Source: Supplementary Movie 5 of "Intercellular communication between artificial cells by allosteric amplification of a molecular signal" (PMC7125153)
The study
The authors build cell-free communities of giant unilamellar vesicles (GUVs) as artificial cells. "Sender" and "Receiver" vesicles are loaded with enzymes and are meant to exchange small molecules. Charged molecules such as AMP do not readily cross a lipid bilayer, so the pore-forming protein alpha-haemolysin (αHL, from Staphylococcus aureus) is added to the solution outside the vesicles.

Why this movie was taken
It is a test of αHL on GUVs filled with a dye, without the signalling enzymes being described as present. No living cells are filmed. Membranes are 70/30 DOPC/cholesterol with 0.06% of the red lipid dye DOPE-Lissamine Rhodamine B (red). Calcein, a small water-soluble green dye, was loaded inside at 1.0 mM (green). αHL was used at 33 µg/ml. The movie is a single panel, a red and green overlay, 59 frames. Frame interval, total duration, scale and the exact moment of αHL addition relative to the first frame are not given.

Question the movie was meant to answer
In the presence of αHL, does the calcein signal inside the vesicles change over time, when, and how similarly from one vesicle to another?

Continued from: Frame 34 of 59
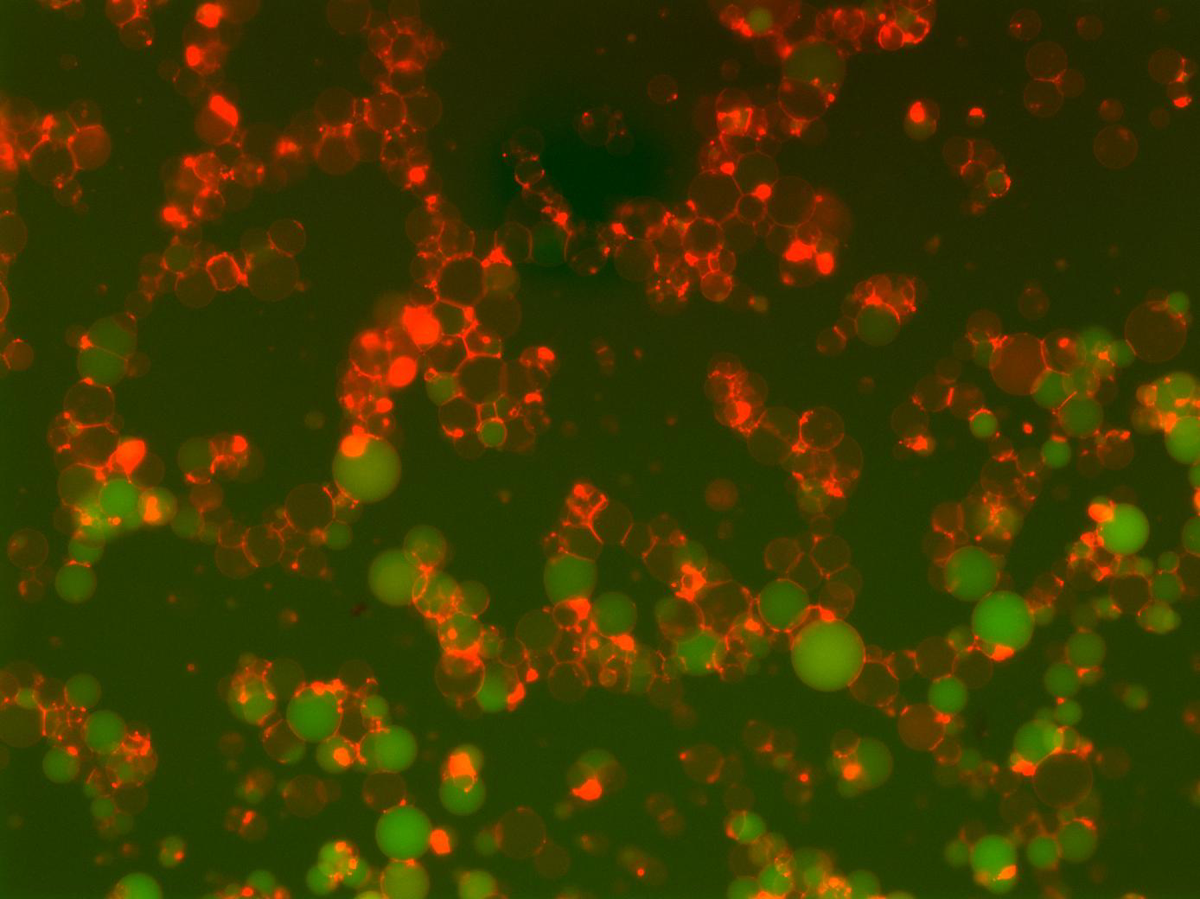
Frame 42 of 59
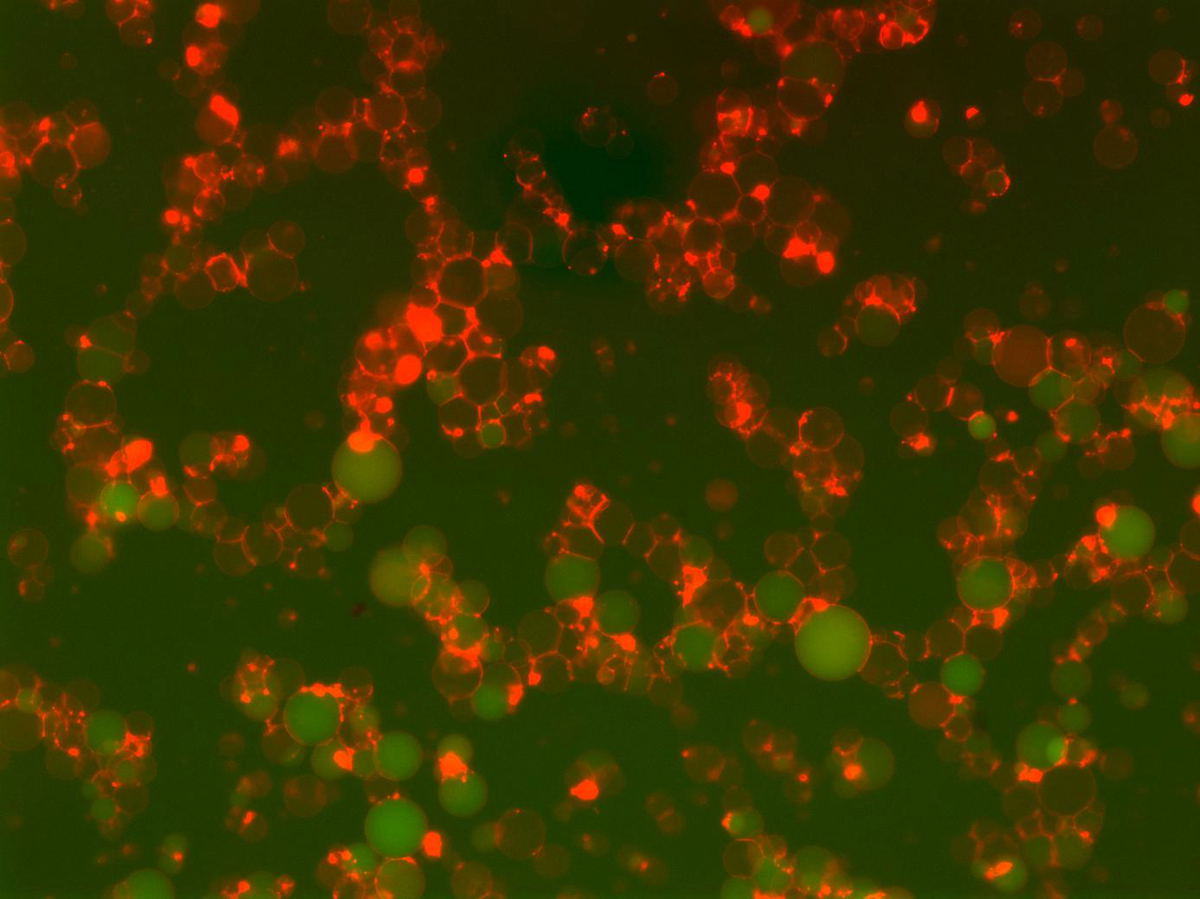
The right-hand chain loses one of its largest filled compartments, with the collapse apparently caught in progress. The vesicle holds most of its calcein through frame 37, though its diameter has grown by almost a fifth since the first frames; in frame 38 it is blurred and dimmer, with dye haze spilling beyond its membrane; by frame 39 it is gone. Its partner moves into the vacated space still filled, and their lipid clump is pulled up. This favours bursting over detachment, though motion during exposure might add to the haze. Swelling before failure fits osmotic rupture; whether αHL caused the osmotic imbalance the movie cannot show.

Nearby, a small filled vesicle vanishes by frame 35 and its lower neighbour later drains to a faint round body, as expected for pores. A bright vesicle in the lower-right cluster is lost by frame 37.

The main change across the field is that surviving lumens dim together: after correction for the flicker, eight retained vesicles lose on average about 30% of their contrast while their diameters grow by about 7%. Swelling dilutes the trapped dye and explains roughly half of this. From about frame 37 the calcein signal summed over a whole lumen also begins to fall in most of them, so slow outflow, or bleaching of trapped dye that sealed vesicles cannot replenish, must contribute.

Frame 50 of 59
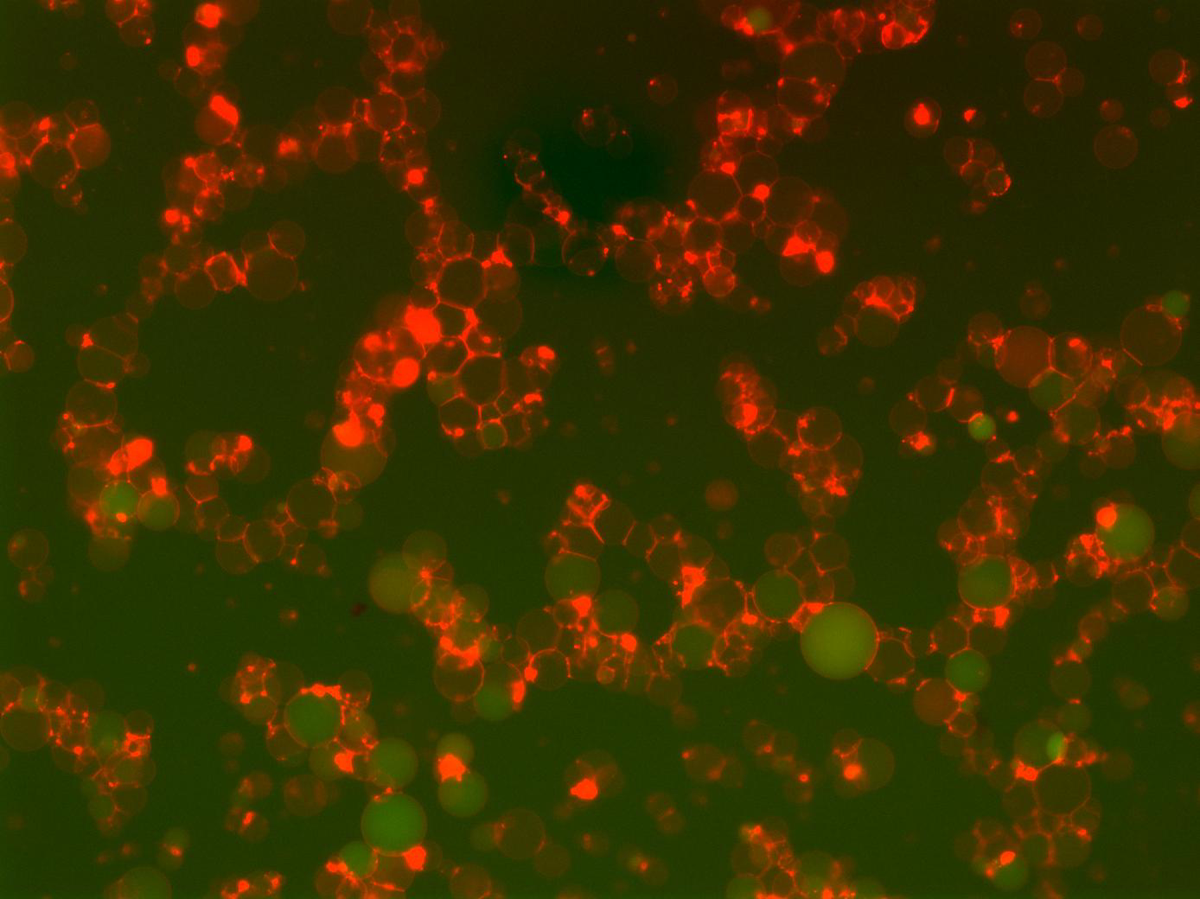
Calcein escape reaches another of the largest compartments. The vesicle below the lipid clump left of centre is still filled in frame 43, but by frame 44 it has lost more than half of its remaining contrast, has shrunk slightly and is drawn inward against the chain, still carrying its clump. Until then it had swelled by about a fifth in diameter. The dye left behind afterwards fades only slowly. Many open αHL pores would have emptied the rest as fast, so a brief tear that released dye and tension and then resealed is likelier. In other work, osmotically swollen vesicles fail in this way, partly emptying and resealing (PMC4197780). Long retention was therefore not permanent resistance.

Elsewhere the losses are gradual. A large filled vesicle at the right edge and the pair in the upper left-hand chain fade without collapse. The largest right-central vesicle and the other retained lumens also dim steadily, on average by almost a third of their frame 42 contrast, while swelling only slightly further. Dilution alone no longer explains this, so slow leakage or bleaching is removing signal.

The solution rises and then falls, but these losses persist when that flicker is allowed for. Several mid-sized lumens now barely exceed the solution.

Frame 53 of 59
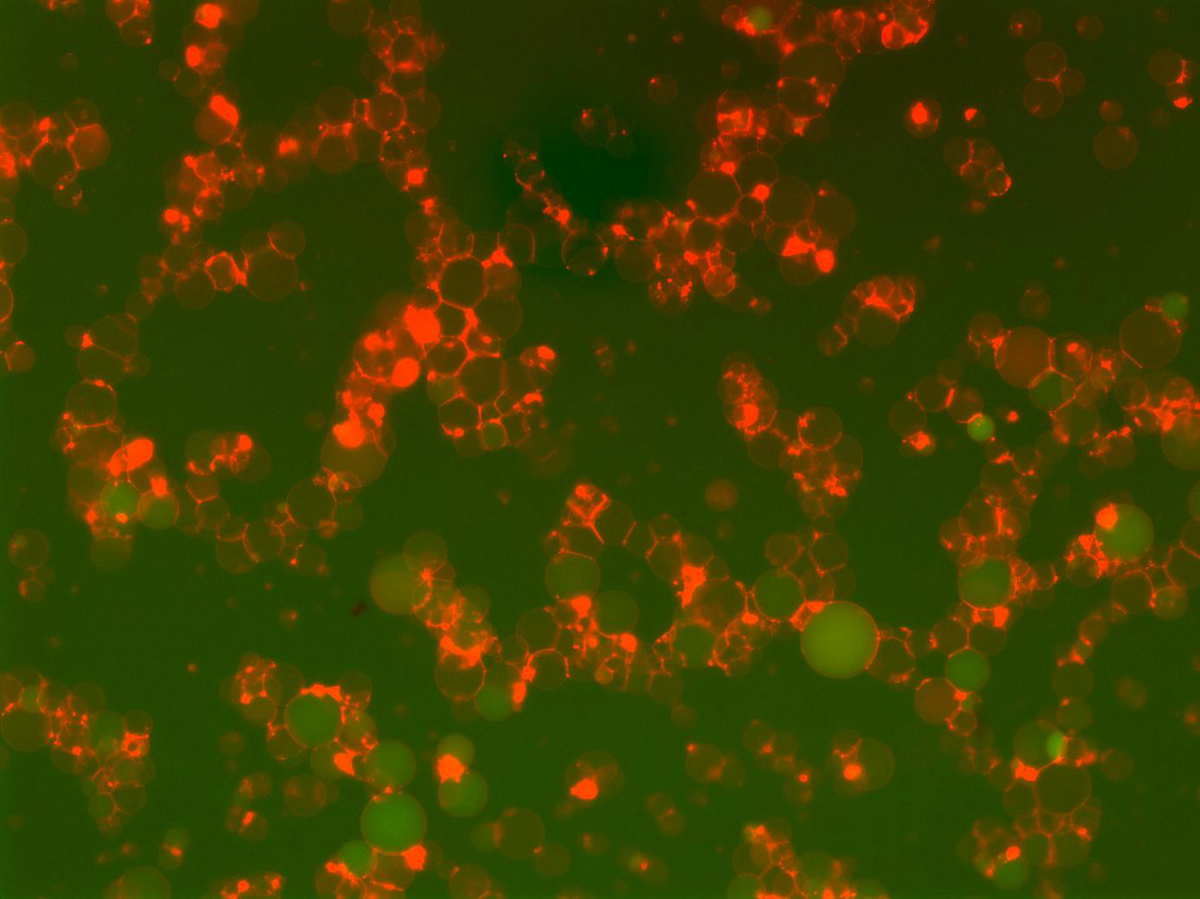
Calcein leaves slowly or not at all over these frames: there is no new abrupt draining or bursting. The largest filled vesicle right of centre, the filled members of the lower-left cluster and the small filled vesicle in the right-hand cluster all still hold dye. Their membranes probably have few working αHL pores, even though many neighbours have emptied.

Flat shared walls and lipid clumps keep their arrangement, so emptied vesicles evidently stay intact and adherent over this interval.

The solution dims for two frames and then brightens strongly, with no matching loss from any lumen, so this is not released calcein. The change adds nearly the same amount to solution, lumens and shaded areas, which makes filled lumens look pale against the solution without removing their dye. Beneath it, the retained lumens lose on average about a tenth of their contrast, continuing the slow fade of the preceding frames; swelling is by now too slight to account for it. Emptied lumens brighten with the solution too, but this is the same shared offset, so it does not show dye re-entering.

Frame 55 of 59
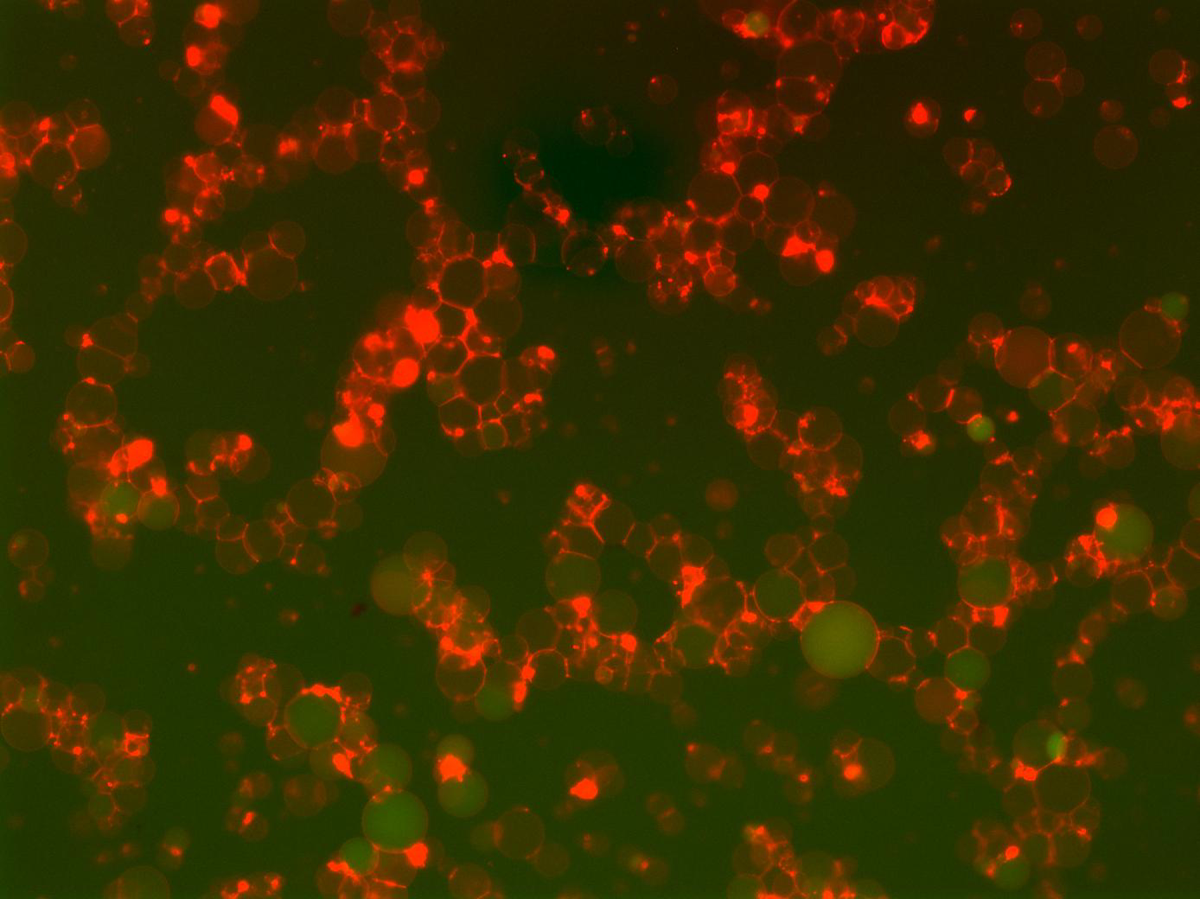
Calcein stays largely where it was over this short interval, with no convincing draining or bursting. The largest filled vesicle right of centre, the filled members of the lower-left cluster and the small one in the right-hand cluster all keep dye and hold their places. Their bilayers therefore remain far less permeable than those of neighbours emptied long ago, probably because few working αHL pores have formed in them.

The calcein signal falls step by step across the whole field, in solution and lumens alike, while the rhodamine-lipid membranes barely change. That points to fluctuating calcein excitation or display scaling, not escape. Filled lumens look clearer against the darker solution, but once the flicker is allowed for they have lost a further tenth or so of their contrast, so the slow fade goes on unseen beneath it.

Adherent clusters hold their flat shared walls. A faint, out-of-focus body appears just below the largest filled vesicle, probably a free, already emptied vesicle drifting past rather than a product of that vesicle, which is unchanged.

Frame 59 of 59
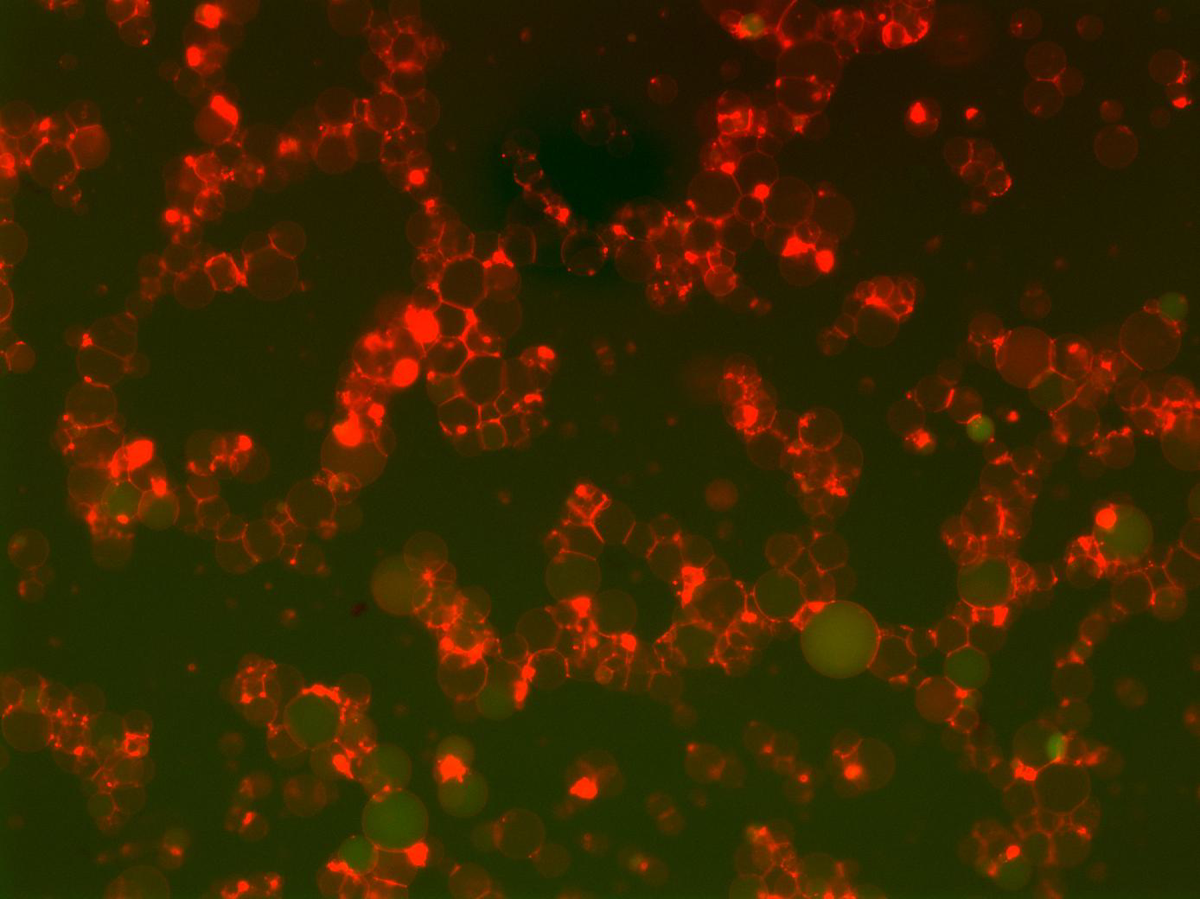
The movie ends with no abrupt draining or bursting, but calcein is still being lost slowly. Frames 57–59 can be compared directly with frames 51–52, when the solution was equally dim: the largest filled vesicle right of centre has lost about a fifth of its contrast, others a quarter to over a third, yet one small vesicle in the right-hand cluster only about an eighth. Bleaching should act on all of them, so the larger losses suggest slow leakage through few pores. Solution and lumens brighten together at frame 56 and dim by frame 57 while rhodamine-lipid barely changes, which is not escape.

The faint body below the largest vesicle has gone and other blurred ones appear elsewhere, supporting free vesicles drifting past.

Across the movie, most initially filled vesicles lost their dye, mostly early but at very different times. Many kept round, adherent membranes, as expected for pores that would also pass AMP; others vanished, probably by bursting. Those that stayed filled swelled to about 1.3 times their early diameter, while emptied ones kept their size, as expected if trapped solute draws in water. Uneven αHL assembly could explain the spread in timing, but without αHL-free vesicles here, the movie alone cannot prove that αHL caused the losses.

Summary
Each giant vesicle is a minimal cell, with a rhodamine-labelled lipid bilayer holding calcein that should not cross it unaided. In other work, αHL monomers assemble into narrow pores (about 1.4 nm at the constriction, PMC3913706) that pass small charged molecules but retain enzymes.

At frame 1 most lumens are filled. Calcein escape is most frequent early: by frame 8 the brightly filled area has fallen by about four-fifths in the upper half of the field but by only two-fifths in the lower half. Losses then come singly between quiet spells, including large compartments (frames 12–18, and 43–44). From about frame 35 the remaining lumens also fade together, and by frame 59 they keep on average about a quarter of their early contrast.

Many emptied vesicles keep round, adherent membranes of constant size, as expected for pores. Vesicles that stay filled swell instead, to about 1.3 times their early diameter by the end. Others vanish, probably by bursting: frames 14–15, and frames 37–39, where collapse was apparently caught in progress. Touching neighbours lose dye independently, so adhesion does not join their contents. Times are frame numbers only, because the interval is unknown.

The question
The movie answers partly. Calcein inside the vesicles clearly falls with αHL present: frames 1, 8, 15, 34 and 59 show the progression, and frames 2–8 the main early losses. Timing and course differ greatly between vesicles. Some drain within one frame (12–13, 22–23), others over several (the large vesicle at the top of the right-hand chain, mostly frames 11–18), and a few never empty fully.

Lower brightness is not always escape. Until about frame 37, swelling alone explains most dimming of the retained lumens, because the signal summed over a lumen hardly falls. After that it does fall, at rates that differ between vesicles, which favours slow leakage, although some bleaching cannot be excluded. The solution's flicker is an imaging effect. Without αHL-free vesicles, a known addition time or a frame interval, the movie cannot prove αHL caused the losses or give rates.

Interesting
1. Vesicles in the upper half mostly emptied before those in the lower half (frames 1–8). αHL may have arrived as a front, or bound earlier vesicles and been depleted. I am confident of the pattern, not the cause. Fluorescent αHL added from a known side, or premixed, would test this.

2. Filled vesicles swell while emptied ones do not (compare frames 5, 25 and 50). If they stay spherical, their volume roughly doubles. I am confident of the widening; flattening onto the chamber floor could contribute. Water entry toward trapped solute is the likeliest cause, and pores would end it by letting small solutes equalise. A bilayer stretches only about 5% in area (PMC4197780), so the extra membrane must come from a store, perhaps the lipid clumps or nested membranes; that is a guess. Confocal stacks at matched and unmatched osmolarity would test it.

3. Some vesicles vanish while adherent partners survive filled (frames 7–8 and 37–39). Two of the largest had widened by about 8% and 19% before they were lost, which supports osmotic rupture. A third widened by about a fifth, then lost over half its dye in one frame, shrank slightly and kept the rest (frames 43–44), like a tear that resealed. Detachment is possible in some cases, and αHL's part is unknown. Varying osmotic protection and adhesion, with αHL-free and non-pore-forming mutant controls, would separate these causes.

